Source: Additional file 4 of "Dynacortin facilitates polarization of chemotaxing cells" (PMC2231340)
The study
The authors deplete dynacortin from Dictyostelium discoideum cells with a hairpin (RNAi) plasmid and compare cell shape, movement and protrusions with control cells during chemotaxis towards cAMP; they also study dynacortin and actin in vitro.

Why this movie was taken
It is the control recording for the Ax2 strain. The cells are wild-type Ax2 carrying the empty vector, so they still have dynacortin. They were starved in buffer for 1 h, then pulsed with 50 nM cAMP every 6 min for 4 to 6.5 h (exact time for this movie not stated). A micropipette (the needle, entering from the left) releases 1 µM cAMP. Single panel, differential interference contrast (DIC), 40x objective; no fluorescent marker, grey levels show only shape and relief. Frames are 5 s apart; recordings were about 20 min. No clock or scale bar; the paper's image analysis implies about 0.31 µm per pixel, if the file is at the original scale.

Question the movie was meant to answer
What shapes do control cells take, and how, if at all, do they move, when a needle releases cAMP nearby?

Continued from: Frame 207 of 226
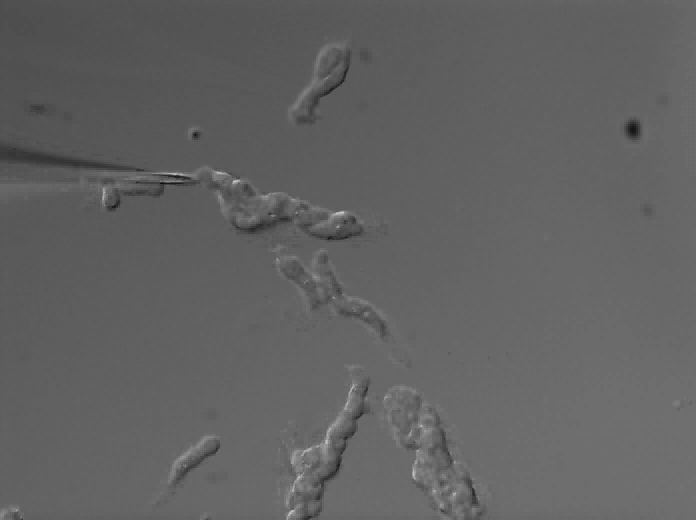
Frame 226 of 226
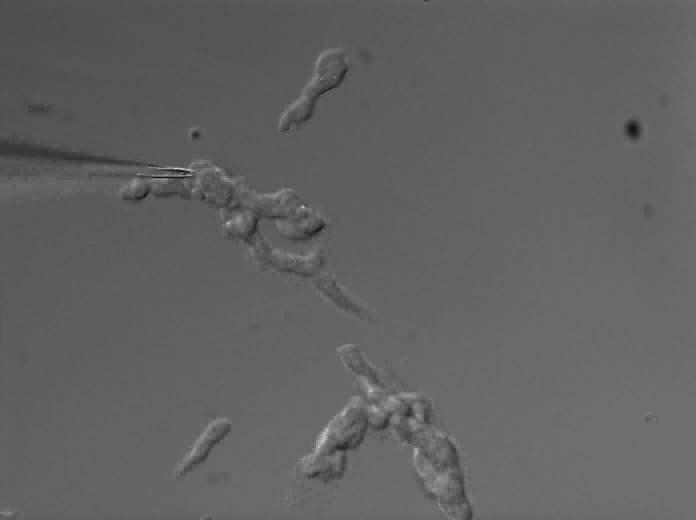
The separate amoebae have now mostly gathered into linked streams around the source. The shaft-side file creeps about 9 µm to the tip and meets the central mass, whose trailing end draws in about 12 µm. The redirected lone amoeba gains roughly 9 µm and joins that mass from below. The mounted cell's lobe instead stays almost fixed as a side spur, so it never becomes a leading front. Their follower hauls in its tail by about 7 µm, or more if the faint thread trailing from it is still cell.

Below, the revived file's front blurs again within 30 s, then by 40-50 s has bent across to the neighbouring group, so its re-adhesion was only partial. Relayed cAMP and cell-cell adhesion probably favour this merger. A slender, needle-ward arm sharpens from the junction while the file's rear comes forward; which group supplied the arm is unclear.

So these controls polarise, steer and move toward the source, but increasingly as files shaped by their neighbours, not by the needle alone.

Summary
Starved *Dictyostelium* amoebae read a cAMP gradient and convert it into one actin-driven front and a contracting rear; in other work this runs through cAR1, Ras/PI3K, Arp2/3 and myosin II, none of which is labelled here. At the start several cells carried competing protrusions. By 40 s arms facing the needle were mostly the ones growing, and by 160 s most cells were elongated and crawling, steering by bending an established front, although the V-shaped amoeba kept rival fronts for about 5 min. After the needle was moved (355-460 s) the tandem pair raised a new lobe toward it within about 15 s.

From 355 s cells increasingly lined up head to tail, probably through relayed cAMP and adhesion. Files broke and re-formed (545-625 s), merged into a branching stream (720 s), and compacted as trailing tails drew in. The stream's leading end reached the tip by 1030 s. By 1125 s most visible cells belonged to two groups, one at the source and one still approaching.

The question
Control cells mostly become slender and polarised, with a blunt or rounded front and a tapered tail. Forked, V-shaped, rounded and compact forms also occur, some only briefly. They move broadly toward the needle by extending the front and drawing in the rear, re-aim when it moves, and end gathered at its tip, largely as head-to-tail files.

The movie answers clearly for shape and for overall directed movement: frames 1-33 show polarisation, 73-93 re-aiming, and 207-226 arrival. It answers only partly for individual chemotaxis, because neighbours also guide cells and outlines overlap. The tip itself drifted about 20 µm toward the tandem pair before 355 s, so not all of that approach was crawling. Speeds are approximate: the scale is inferred, and about three frames in ten nearly repeat the one before, so elapsed times may be overstated if only the distinct frames are 5 s apart. The movie cannot show dynacortin's role without the depleted cells.

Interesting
1. Followers trace their leader's path. Around 425-515 s, a follower rounded its leader's bend instead of cutting toward the needle. Guidance by cAMP from the tail, adhesion, or both could explain this. The behaviour is clear, the cause uncertain. Test it in cells lacking adenylyl cyclase ACA or end-to-end adhesion, with a cAMP reporter.

2. Head-on contact resets polarity. In meetings from about 160 and 920 s, old fronts stalled or withdrew and new lobes formed, though not all became fronts: one arm in the first meeting faced away from the needle before being drawn in, and one lobe in the second stalled as a spur. Contact may locally suppress actin assembly. Moderately sure, from two events with overlapping outlines. Test by imaging Ras and F-actin reporters during many collisions, with and without a gradient.

3. Cells in files seem to lose substrate grip. In the column, a body began to blur at about 545 s, and by 625 s it and the column end behind it had left their place; the entering file's front was blurred near 795 s and again around 905-970 s, sharpened by about 985 s, then blurred again near 1060 s. Cell-cell adhesion may carry poorly attached cells. This is tentative, since only focus suggests it. Test with z-stacks plus interference reflection microscopy.

